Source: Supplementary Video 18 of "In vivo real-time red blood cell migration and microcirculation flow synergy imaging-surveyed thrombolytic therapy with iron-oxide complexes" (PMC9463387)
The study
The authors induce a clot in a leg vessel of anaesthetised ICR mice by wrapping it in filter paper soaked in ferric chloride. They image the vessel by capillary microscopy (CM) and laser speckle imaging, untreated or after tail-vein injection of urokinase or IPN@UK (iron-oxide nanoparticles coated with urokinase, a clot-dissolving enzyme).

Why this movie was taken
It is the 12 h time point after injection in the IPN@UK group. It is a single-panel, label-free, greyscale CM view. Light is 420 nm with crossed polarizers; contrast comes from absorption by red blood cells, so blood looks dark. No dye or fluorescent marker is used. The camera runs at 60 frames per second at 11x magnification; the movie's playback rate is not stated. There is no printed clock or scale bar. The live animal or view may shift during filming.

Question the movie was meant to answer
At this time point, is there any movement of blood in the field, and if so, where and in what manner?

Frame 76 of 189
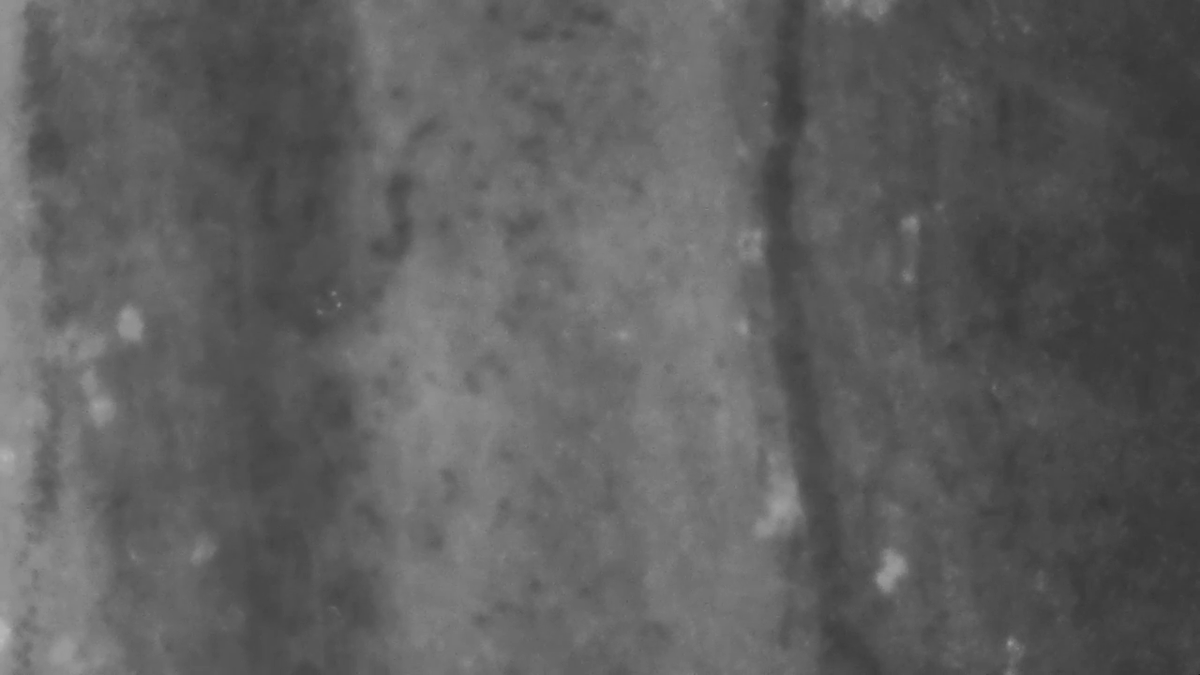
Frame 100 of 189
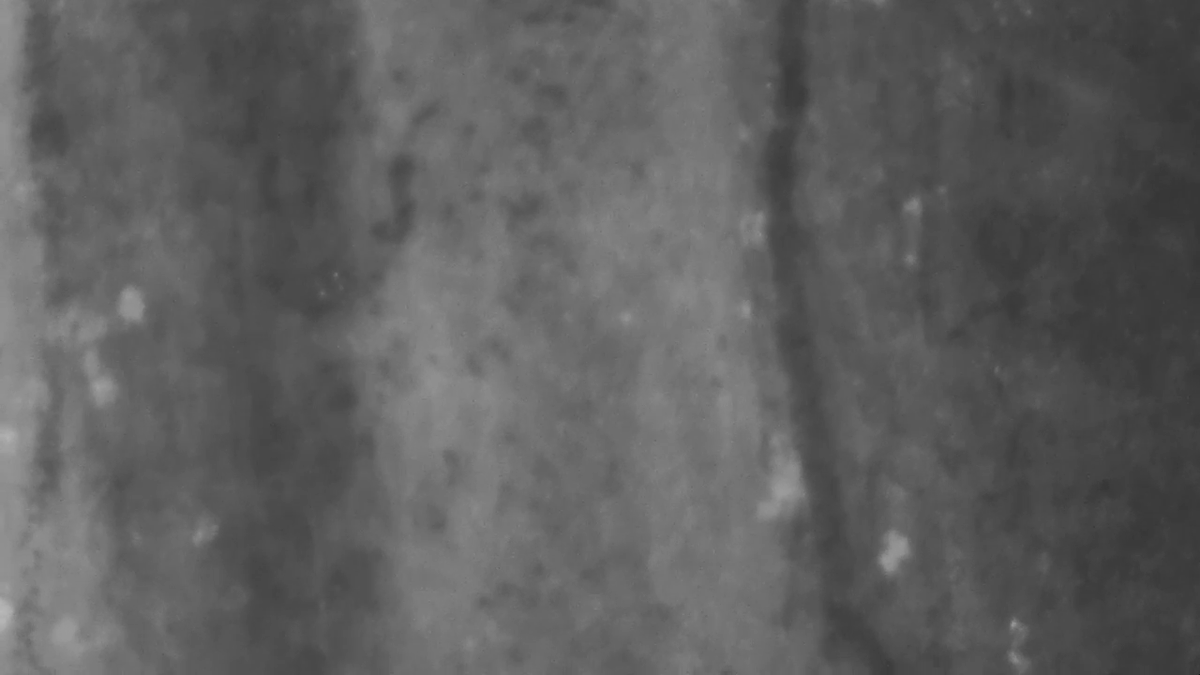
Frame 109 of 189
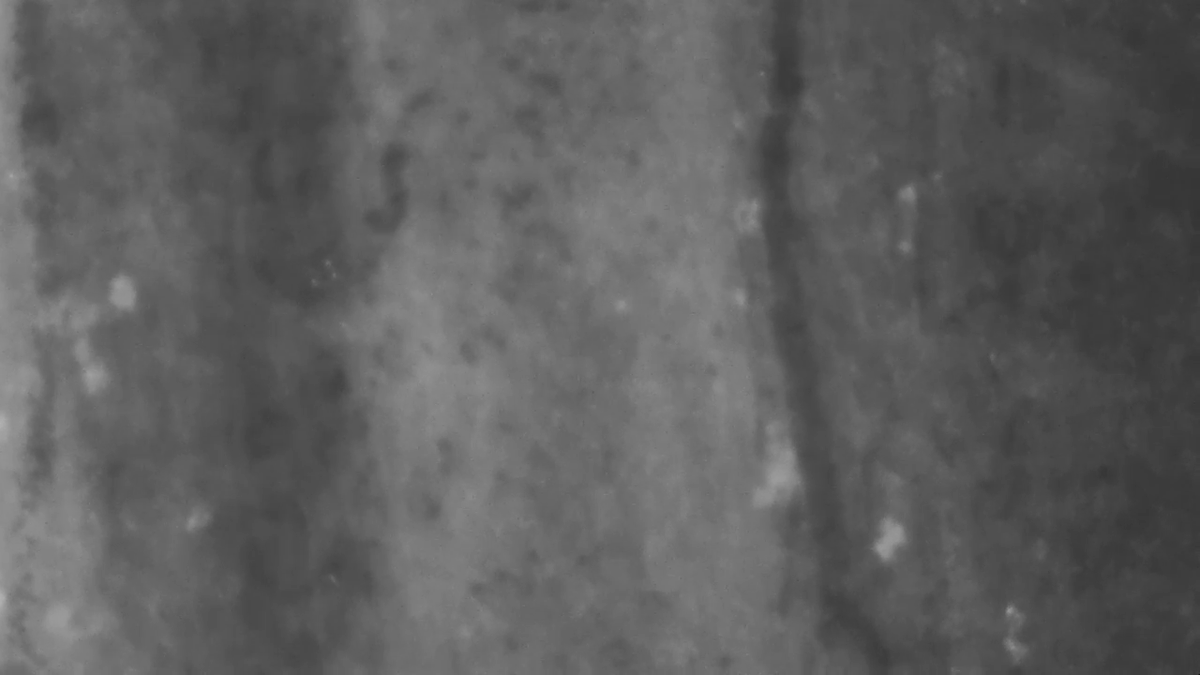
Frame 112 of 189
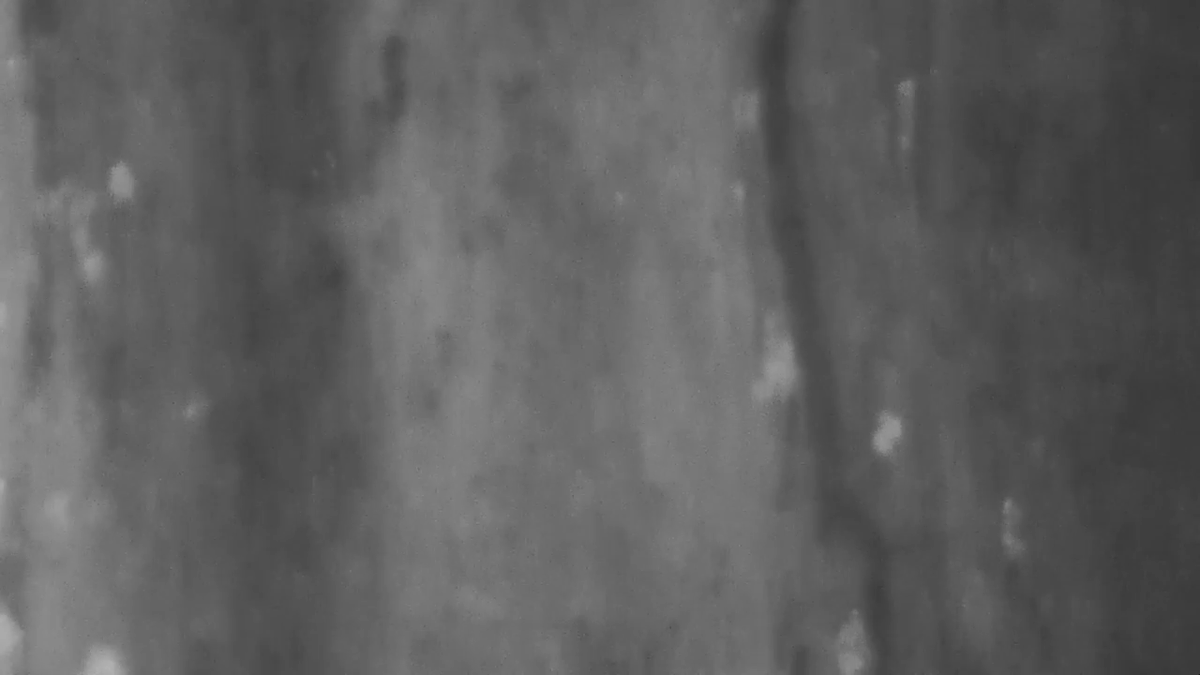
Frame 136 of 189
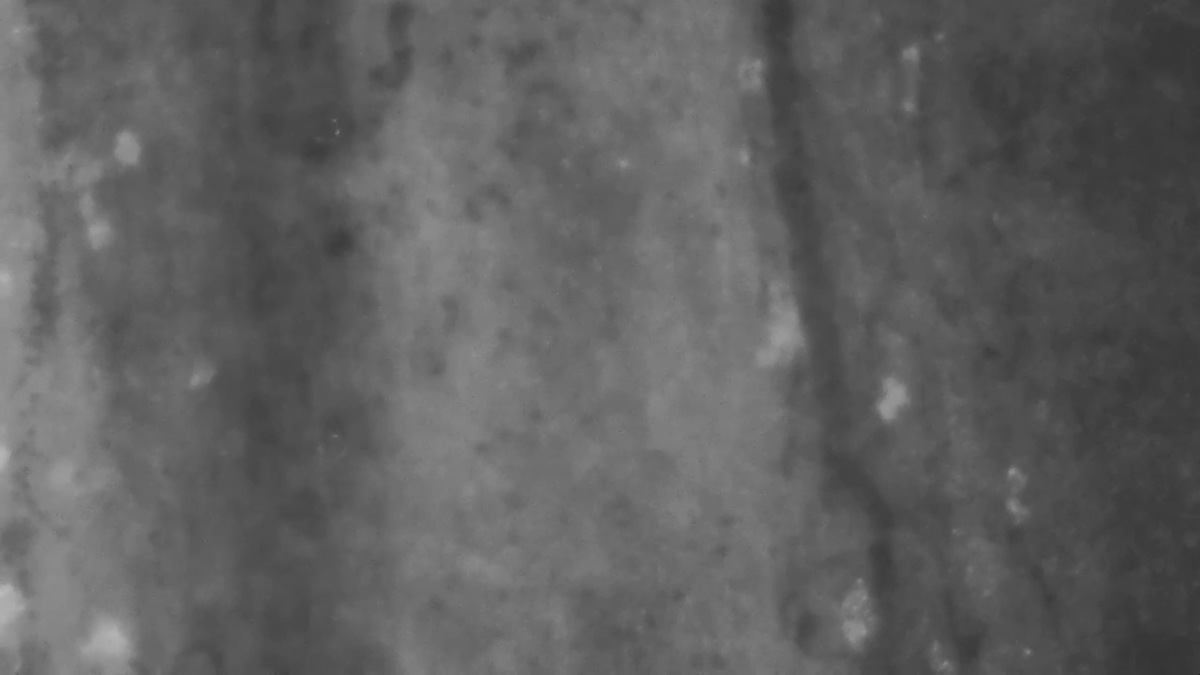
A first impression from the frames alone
A compact dark spot becomes more distinct where the slow stream stalls. Seen: in the rest around frames 54-70 this place is only a diffuse darker patch. By about frames 81-109 it is a compact dark spot, and after the slide of frames 109-113 it is still there at the same distance from neighbouring flecks. Earlier notes followed patches coming toward it and slowing severalfold. Inference: red cells may be accumulating on the upstream side of a partial obstruction within a couple of seconds, as in local packing or renewed clot growth despite urokinase. Focus also improved over this stretch and a nearby patch darkened too, so the accumulation is not proven.

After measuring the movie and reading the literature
Drifting dark patches lodge in one spot
In one movie of a mouse leg 12 hours after clot-dissolving treatment, dark patches, probably red blood cells, drift along the edge of a dark band and one spot there becomes lastingly darker, with most of its gain split between a slow early rise and a jump as the view slides.

Untested first: nothing marks red cells, platelets or fibrin, no obstruction is resolved, the event is a single one, and its largest step falls while the view slides. The cause is therefore inferred.

What is seen, in 1 spot of 1 movie, is real. After alignment to fixed tissue the spot's absorbance over its surroundings rises from 0.113 at frames 30-50 to 0.152 at 101-108, 0.199 after the slide and 0.215 at 131-140, and stays near 0.20. Fixed dark specks stay flat apart from a dip at the slide, and local sharpness falls as the spot jumps, although it is weakly related to the spot earlier (rho 0.27). Among 950 boxes outside the stream, 1 matches the rise before the slide and 1 the rise across it, both at the rim of a bright speck.

Inside the stream the picture is more modest. Before the slide 9 of 175 boxes rose as much, because patches were passing, and the spot itself partly fell back at frames 91-100. Across the slide 0 of 175 matched it. Afterwards there was little lasting gain. So "steady accumulation" is too strong. A fairer account is that one or a few dark clumps came to rest here. Change maps agree: a clump just below the spot shrinks in summed darkness from about 110 to 45 while the spot grows from about 45 to 120-135.

Patches do approach from below. By lag correlation 9 of 12 windows farther away moved toward the spot at 2.4-7.3 pixels per frame and 3 of 12 had the wrong sign; near it 6 of 6 moved that way, 5 at or below 2.1. A second method agrees on slowing below the spot but not at it, and its controls are poor. Some streaks continue beyond, so any block is partial.

No other movie shows it (0 of 5), but none is a fair test: 16 and 17 show the same field with the site partly out of view, and three were seen only as stills. Video 16 ("2 h") frames 1-82 also match Video 17 ("6 h") frames 43-124 at about 0.998, so those labels need care; the reason is unknown.

The paper's Figs 3-5 and supplement give stills, mean speeds and speckle maps and do not describe this. The nearest paper opened reviews capillary stalling, which covers the kind. Left as new is one example in a thrombolysed leg. "Renewed clot growth despite urokinase" is not supported.

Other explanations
1. Slide, or pressure from the glass, moved or squeezed blood into the spot: about 20% as the main cause. For: the largest step (+0.047) spans the slide; registration is poorest there. Against: +0.039 came before it, and a second margin patch near the flecks went from about 41 to 103 at frames 119-130, with no slide.
2. The vessel dips or turns under pale tissue, so patches overlap in projection and are not held: about 10%. For: a pale projection lies just beyond, and some streaks continue past. Against: darkness persists.
3. Focus or compression: about 3%. Against: flat fixed specks, and sharpness fell at the jump. For: weak positive rho (0.27) before the slide.
4. New platelet/fibrin clot growth: about 2%; untested.

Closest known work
PMC13334891 (review of capillary stalling; passages opened) is the nearest opened paper. Same: brief red-cell hold-ups behind leukocytes, red-cell clumps, platelets or fibrin. Different: mainly brain capillaries. Left as new: only one label-free example on the margin of a thrombolysed leg vessel, with an absorbance trace.
PMC13530138, PMC10495839, PMC12340613: abstract openings only; venular failure after recanalisation, and detection and oxygen effects of stalls. PMC6501506 could not be opened.

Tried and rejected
Single-streak tracking jumped between streaks and is not used. Structure-tensor slopes also gave direction in control bands and disagree with slowing right at the spot. Matching Videos 16/17 by fine specks failed (about 0.42); matching on the small vessel and bright specks gave 0.62-0.87. A Video 17 kymograph showed no clear stream. One script returned nothing and was rerun. Of three flecks used to check registration, two stayed within about 1.5 px; one centroid moved about 5 px after the slide, where a nearby patch was changing. Steady accumulation was rejected because of the post-slide plateau.

